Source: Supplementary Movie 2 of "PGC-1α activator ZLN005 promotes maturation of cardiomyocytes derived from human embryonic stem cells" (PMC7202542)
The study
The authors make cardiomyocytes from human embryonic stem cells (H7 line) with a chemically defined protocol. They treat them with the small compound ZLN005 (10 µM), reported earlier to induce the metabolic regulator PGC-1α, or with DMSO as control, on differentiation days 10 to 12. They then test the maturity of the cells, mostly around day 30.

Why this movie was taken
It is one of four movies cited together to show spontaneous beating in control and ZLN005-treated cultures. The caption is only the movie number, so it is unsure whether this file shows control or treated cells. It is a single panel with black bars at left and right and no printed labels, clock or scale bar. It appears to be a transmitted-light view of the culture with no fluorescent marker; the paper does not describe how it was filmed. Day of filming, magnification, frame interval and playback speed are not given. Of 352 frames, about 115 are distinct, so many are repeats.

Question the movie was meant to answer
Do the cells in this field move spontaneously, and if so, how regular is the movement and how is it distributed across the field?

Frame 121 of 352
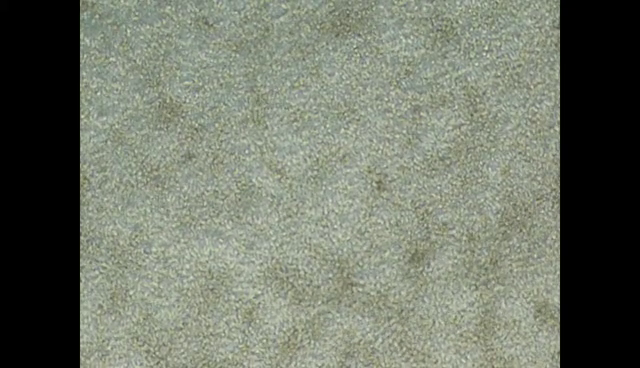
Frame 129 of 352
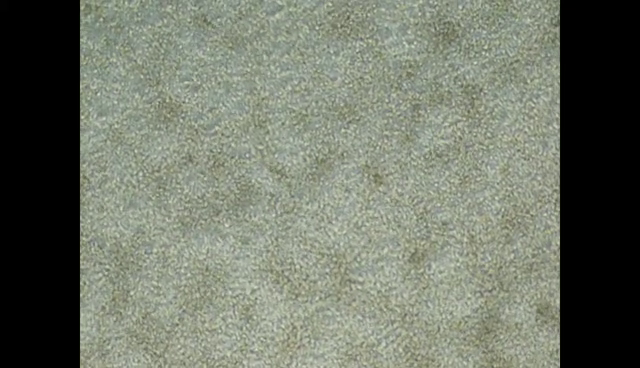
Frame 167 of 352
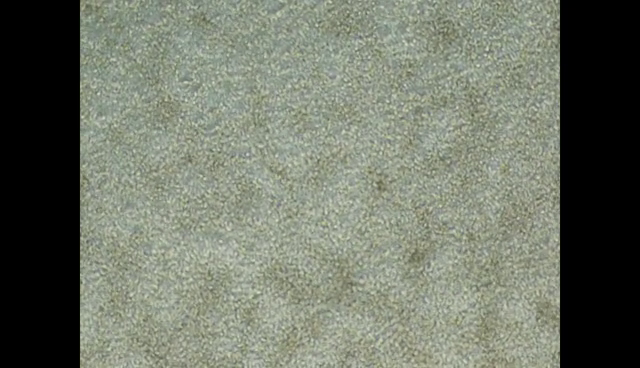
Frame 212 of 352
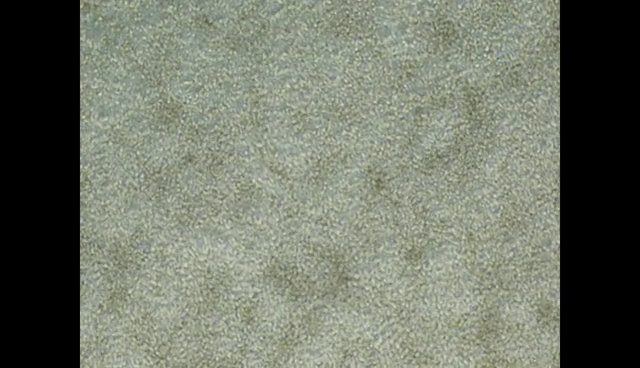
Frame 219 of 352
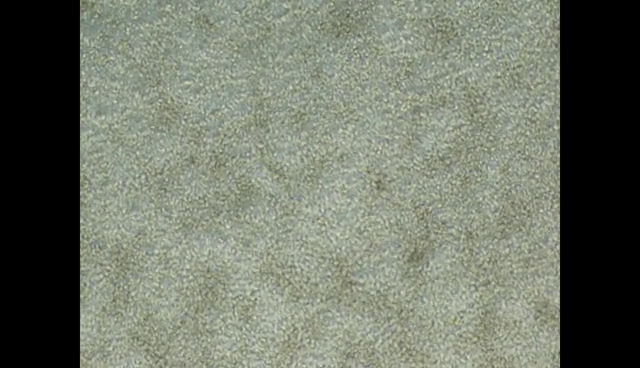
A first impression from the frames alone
Front direction swings together with beat timing, as expected from a moving wave source. Seen: early fronts are diagonal. From about 129 to 167 they bend and become unevenly spaced, then stand more upright and run sideways, with flatter fronts returning near 284 to 303 and at the end. The same tissue carries all of them, so fixed anatomy alone does not explain it. Inference: a source that moves, such as a drifting or meandering spiral tip, changes both arrival angle and interval (a Doppler-like effect). Two competing foci or changing conduction paths remain possible.

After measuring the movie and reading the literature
Beat waves change heading from beat to beat
In one video of a heart-cell sheet, the wave of each beat swings in heading by up to 38 degrees over 16 measured beats, but heading and beat timing are only loosely linked, so a single moving source is not shown and the true source lies out of view.

What cannot be shown comes first. The source is outside the field, no voltage map exists, and the movie is unlabelled, so cause and treatment are untested.

The movie shows a sheet of human embryonic stem cell heart cells contracting in travelling waves. With repeats removed, 110 exposures remain. Timing the contraction at each tile gave 19 fronts moving from the upper left; 15 of 19 cover the whole field, and none is seen to break from beat 2 on.

The reader's description holds. Beats 2-6 head 54-60 degrees below rightward. Beat 7 (about frames 122-161) turns to 36, and later beats range from 22 to 58. Errors are at most 2.3 degrees, and optical flow gives the same swing. In Movie 1, the only comparable video, 9 of 9 fronts keep one heading within 5 degrees, though by a different onset method.

The proposed cause is only partly supported. A moving source predicts that heading and interval change together. Heading does not follow interval at the centre (rho 0.18, p=0.50), nor clearly does the size of the turn (rho -0.31, p=0.24). Early beats alternate long and short with no turn. Yet some measurements favour a loose link: 5 of 7 short intervals but 2 of 10 long ones come with a turn of 15 degrees or more (cut-off chosen afterwards, p about 0.06), and fronts are more convex after short intervals (rho -0.63, p=0.009). Flank correlations of opposite sign follow largely from geometry. Fitted source positions form no track, and beats 9 and 10 are concave, which a point source in uniform tissue cannot produce. Local speed does not fall after short intervals.

What remains is an unstable input beyond the upper left. Later beats pivot around a point just outside that edge with steadier timing (p=0.03 in ranges chosen afterwards, 0.10 for all beats). In two episodes the early arrival moves between flanks. I favour one irregular driver with a shifting exit (50%); two entry routes (30%) fit the concave fronts and weak two-group headings better. Re-entry is inferred, not seen.

The passages read in the source paper describe only more homogeneous beating, and Figure 4 plots single maps. The nearest paper opened, PMC4452796, already reports spontaneous re-entry and changing activation sites in rat monolayers. What is left as new is a beat-by-beat record in one human sheet. This is a new case of a known kind. Wide-field voltage mapping would decide.

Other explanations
1) Two entry directions (two foci, or two channels from one driver), about 30%. For: two heading groups beat one (BIC 128.6 vs 133.1, 16 beats); beats 9 and 10 are concave like merging fronts. Against: no independent clocks seen (steep group's gaps 7.3,3.2,7.7,7.0,8.8,43.1 exposures); headings 22-44 are fairly continuous. Coupled inputs are not excluded.
2) Drifting or meandering spiral tip with a literal Doppler-like shift, as sole cause (the reader's form), about 13%. For: large turns follow 5 of 7 short intervals; convexity rises after short intervals; pivot near the edge. Against: no centre correlation; circular-source fits jump from 430-1100 px (beats 7, 8, 14, 15, 17) to thousands of px or effectively infinite; clearly concave fronts in 2 of 16 beats (9, 10), weakly a third (6), which a point source in uniform tissue cannot make. A spiral arm need not be circular, so this is weakened, not excluded.
3) Slowed conduction inside the field after short intervals, about 5%. Against: local speed is 38-42 px per exposure for all preceding intervals, slightly faster, not slower, after 3.5-5.5 exposures.
4) Artefact (repeats, drift, aliasing), about 2%. Against: intensity and flow agree, drift small, about 6 exposures per cycle. Phase steps do not follow hold length, but that phase was band-passed, so the test is weak.
5) Fixed anatomy alone: does not fit, since the same tissue carries headings of 22 and 60 deg.

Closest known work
Nearest opened: PMC4452796 (passages). Neonatal rat monolayers; spontaneous re-entry on glass, and changes of activation site with unstable period. Same: spontaneous monolayer activity with changing origin or re-entry. Differs: calcium dye maps, rat cells, the re-entry example is stable at 255 ms, and no per-beat heading against interval in the passages read. Left as new: only a per-beat heading and timing record from dye-free video of one human stem-cell sheet.
PMC4234245 (passages): simulation; wave direction is most diverse near a rotor pivot, also with meander. Differs: computed, no human cells.
PMC6004038 (passages): spontaneous re-entry in HL1-6 cells with a core fixed for the recording; cites meander elsewhere. Differs: core in view, mouse atrial line.
PMC5339708 (searched for terms): human stem-cell heart cells in two dimensions; no match for spiral, re-entry or meander.
PMC10363137 (abstract only): simulated anchored vs meandering spirals. PMC6195347 (abstract only): spiral cores dragged by light in rat atrial monolayers.

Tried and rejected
Frame-difference energy as a beat trace (multi-peaked). Band-passed phase (smooths intervals; replaced by event detection). Circular-wave fits as a source tracker (unbounded for most beats). In-field slowing after short intervals (not found). Early pivot for beats 2-6 (SD 0.08 at about -3000 px) rejected as overfitting: two free numbers for four intervals. Movie 4 heading spread (SD 34.5 deg) not taken as beat-by-beat swinging: 7 of 8 viewed frames share one right-to-left pattern, some with a blue spot, and one shows a different origin. Not run: the same steepest-drop event pipeline on Movie 1; not possible here: tip tracking and voltage mapping.

